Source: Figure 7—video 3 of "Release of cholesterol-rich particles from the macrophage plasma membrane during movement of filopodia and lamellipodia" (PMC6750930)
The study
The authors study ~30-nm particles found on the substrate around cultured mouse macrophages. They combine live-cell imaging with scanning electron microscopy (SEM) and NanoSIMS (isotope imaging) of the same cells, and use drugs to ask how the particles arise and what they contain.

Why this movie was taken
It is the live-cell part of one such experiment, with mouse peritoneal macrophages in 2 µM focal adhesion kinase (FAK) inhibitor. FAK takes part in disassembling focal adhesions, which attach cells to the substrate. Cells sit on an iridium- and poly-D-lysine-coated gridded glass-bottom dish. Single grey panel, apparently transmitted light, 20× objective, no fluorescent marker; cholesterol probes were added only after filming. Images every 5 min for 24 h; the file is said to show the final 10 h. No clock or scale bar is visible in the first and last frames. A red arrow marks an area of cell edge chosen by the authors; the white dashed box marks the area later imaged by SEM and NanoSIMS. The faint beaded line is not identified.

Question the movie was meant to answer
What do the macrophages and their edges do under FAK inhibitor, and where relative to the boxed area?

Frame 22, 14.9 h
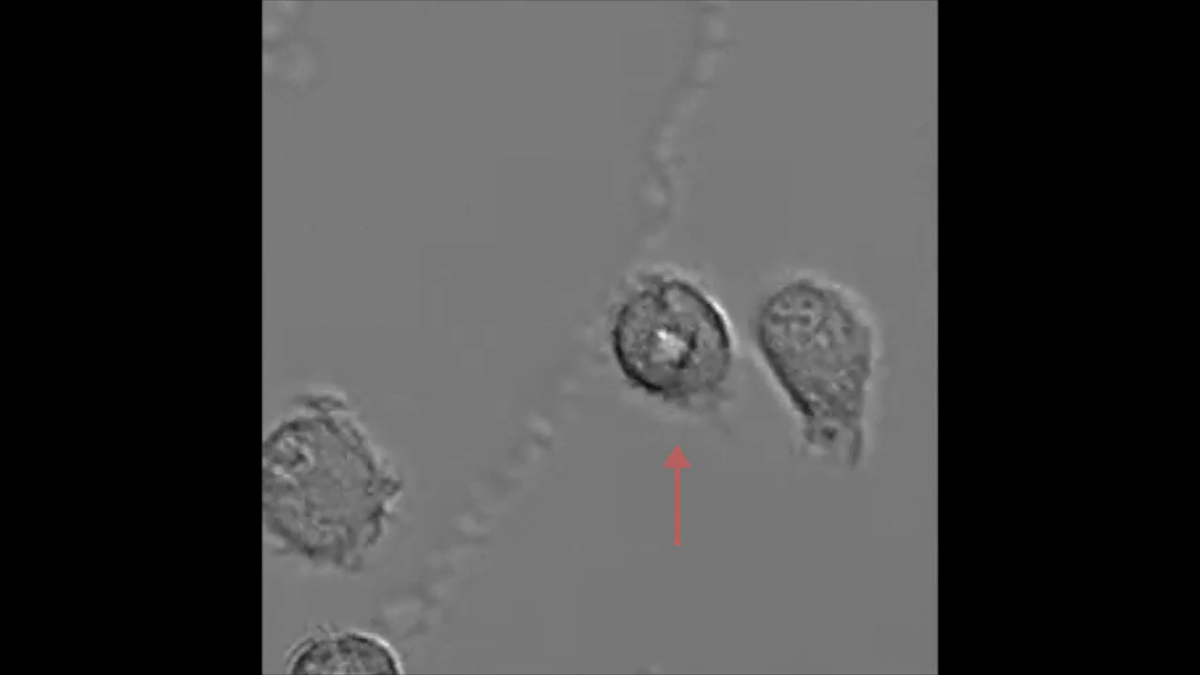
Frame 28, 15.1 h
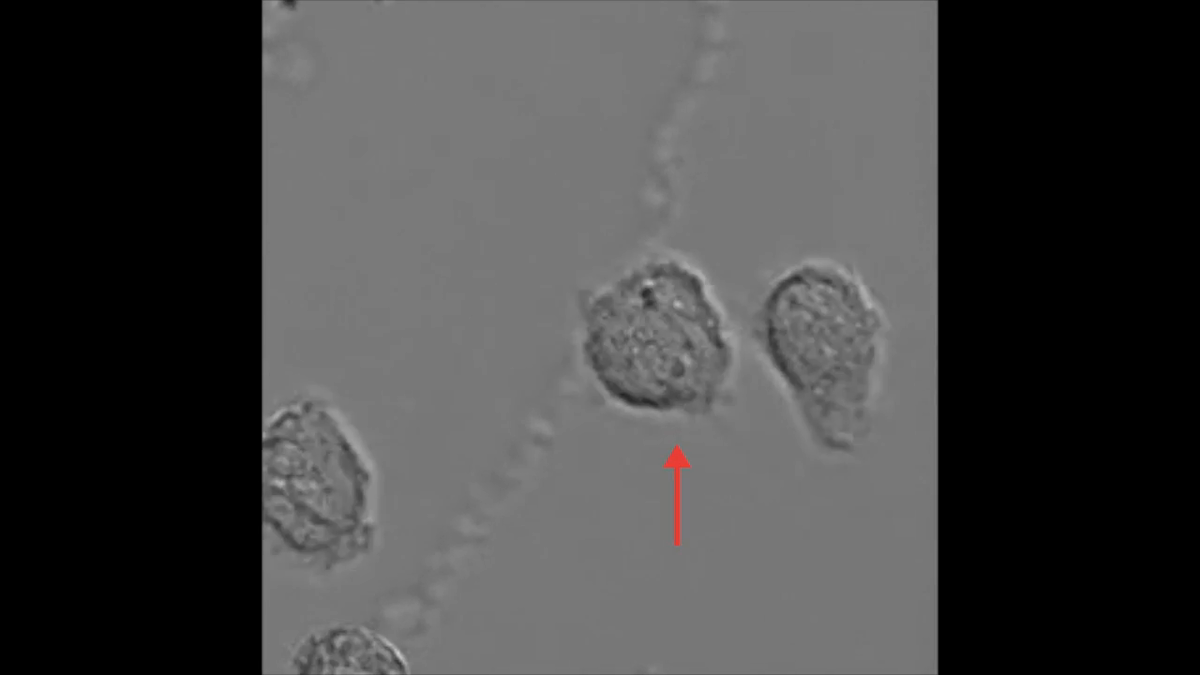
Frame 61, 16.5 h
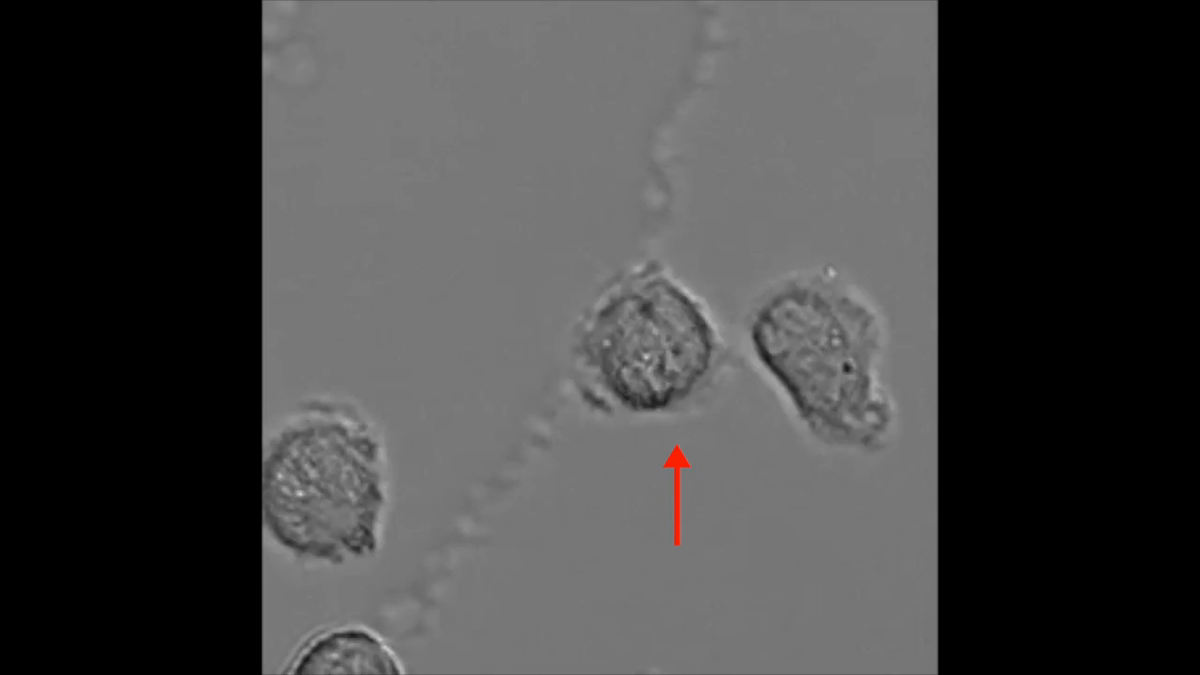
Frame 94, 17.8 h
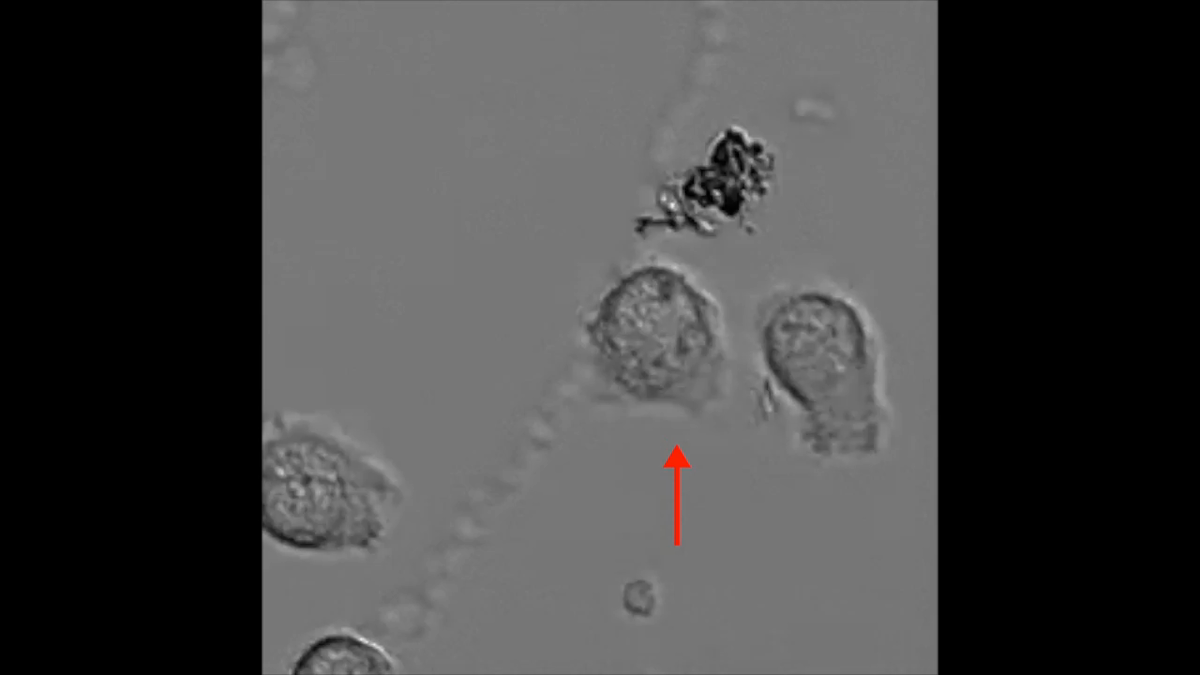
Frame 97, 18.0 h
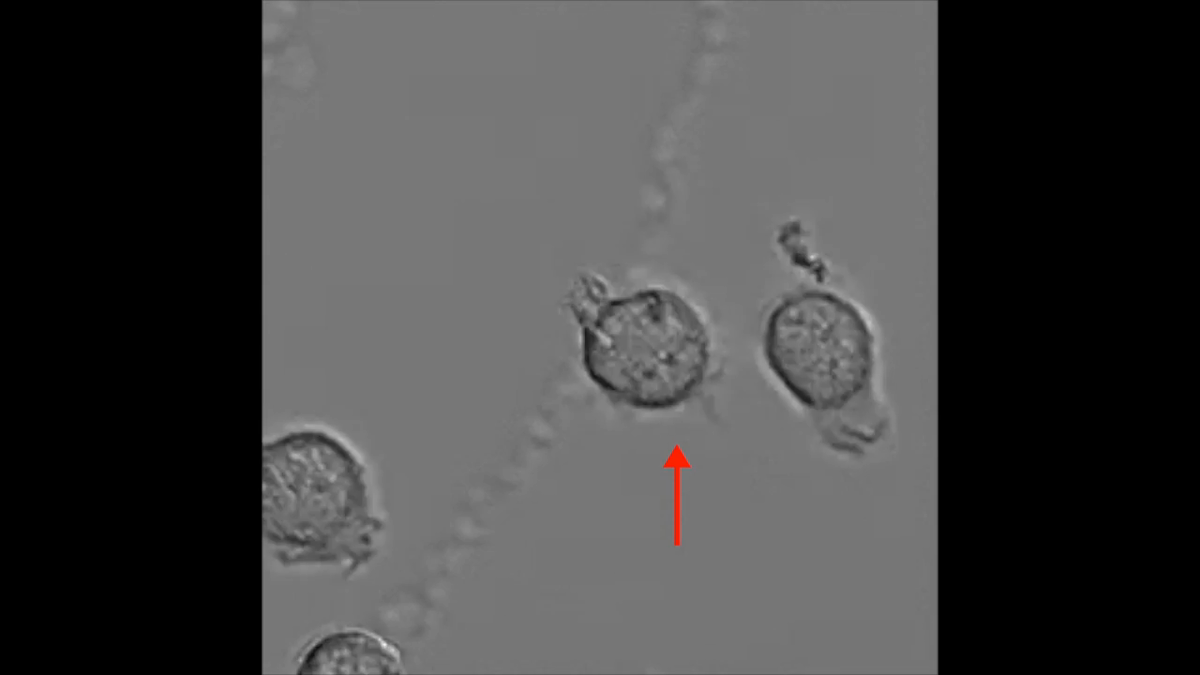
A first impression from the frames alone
A lasting dark inclusion swings slowly round the cell toward the neighbour-facing side. Frames show the dark patch near the pole opposite the arrow, slightly to the side away from the neighbour, at 14.5-16.0 h. It is modestly toward the neighbour by 17-19.6 h, further round at 20-22 h, and on the facing flank at 22.8-23.3 h, then slightly back at 24.0 h. My rough estimate is a net swing of well over 45 degrees, mostly in one sense, with reversals, while the rim ruffles and contracts many times. The notes recorded only its persistence. Inference: the whole cytoplasm or nucleus could be rotating slowly, the organelle could be drifting along the cortex, or the centrosome-linked organelle cluster could be turning toward the neighbour. Slow directed movement under rapidly fluctuating edges would imply an internal timescale separate from edge turnover.

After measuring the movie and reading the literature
One macrophage's interior slowly turns under restless edges
In one of one trackable rounded macrophage in a FAK inhibitor, a lasting dark spot moved about 70 degrees clockwise around the cell, with reversals, and the rest of the cell's inner texture tended weakly to turn with it while the edge kept ruffling.

What could not be tested comes first. There is one trackable cell, no nuclear or centrosome marker, and no matched drug-free cell. Nothing here speaks to FAK, mechanism or macrophages in general.

In that one cell, a dark inclusion lies just inside the edge. The first reader said it swings slowly round toward the neighbour. The pixels agree about the movement. The file has 82 distinct images, each repeated about three times, so clock rates are uncertain by about 1.5-fold. The inclusion's angle, clockwise from the top, goes from -13 degrees in the first ten images to +62 in the last ten, peaking near 75-80, with several reversals and a late retreat. The cell centre barely moves. The track rests on 48 positions anchored by eye, because automatic tracking failed.

Directed motion is not established: an unbiased random walk fitted to the trace gives as large a net swing in 8.0% of runs and as strong a trend in 2.8%.

Does the rest of the interior turn too? With static shading removed and the inclusion's sector left out, texture matched better when turned with the inclusion than against it. Only 2 of 300 random walks did as well, and none of 100 trajectories having the same trend but shifted reversals. Excluding the whole half-cell around the inclusion gave the same result, and both halves of the film agreed. Against this, the correlations are only a few hundredths, no turn at all matches as well at short lags, and lags of 8-16 images lack a consistent peak. I read this as weak, partly coherent turning of the interior, about 60% likely, with lone organelle drift as the main rival.

Turning toward the neighbour is not supported beyond the final position. Window averages suggest the neighbour's granules moved the opposite way, toward the central cell, but frame-wise and texture measurements did not bear this out.

None of five opened movies gave a positive repeat. Texture was measured in three round cells of the sister FAK-inhibitor movie and none turned clearly. The others were viewed only.

The passages read and Figure 7 supplements 4, 5 and 6 concern particles and cholesterol probes, not internal motion. The nearest paper opened describes isolated Caco-2 cells turning nucleus and cytoplasm clockwise at about 50 degrees per hour. What remains new is one candidate macrophage example, slower and less regular, of modest interest.

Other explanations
1. One organelle drifting along the cortex, no wider turn; about 30%. For: it is the strongest moving feature and peripheral (about 40 of 56 px radius), texture evidence is weak. Against: texture follows its reversals.
2. Unbiased wandering rather than directed motion (applies to either reading above): not excluded, net change 8.0%, trend 2.8%.
3. Turning toward the neighbour or centrosome reorientation; about 10-15%. For: the spot ends on the neighbour-facing flank; in window averages the neighbour's granular zone goes from -4 to -91 deg, toward the central cell. Against: frame-wise dipole is non-monotonic, mask dependent and sometimes incoherent; neighbour texture shows no clear rotation; the bright left rim contaminates the last window; the spot retreats at the end. Nominal rho -0.70, p 0.036, over 9 windows of one pair, between two trending series, is weak.
4. Intrinsic chirality; about 10%. Against: reversals; one cell.
5. Artefact or different objects; about 5%. The substrate line is stationary by eye and the spot continuous, but the track is hand-anchored.
Rivals 2-4 overlap with the main reading, so figures do not add to 100%.

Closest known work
PMC12387757 (opened, passages) is the nearest: isolated Caco-2 epithelial cells turn nucleus and cytoplasm clockwise at about 50 deg/h for more than 8 h, slower on poly-L-lysine; actin and myosin II are responsible. Same: slow turning of the interior in a non-migrating cell on coated glass, seen label-free. Differs: many cells, nucleus tracked, consistent direction. What is left as new is only a candidate macrophage example, one cell, slower and with reversals.
Not opened, listings only: PMC6050267 and PMC12582641 (keratocyte cell-body rotation); PMC3708132 (T-cell centrosome reorientation); PMC7593626 and PMC5021942 (centrosome orientation). One macrophage nuclear-rotation search returned no such case; that does not prove absence.

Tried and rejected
Automatic tracking of the darkest blob jumped to the rim. Raw texture correlation was dominated by static shading, so the time mean was subtracted; this pushes the zero-shift score negative but treats clockwise and counter-clockwise alike. A synthetic 14-degree turn plus noise was recovered as 14 degrees, a control of the shift estimator only. Fig 7 video 4: 0 of 3 round cells clear; peaks at the search edge, near zero or inconsistent. Neighbour counter-rotation: suggestive in window averages, not supported frame by frame or by texture. Drug dependence could not be tested.

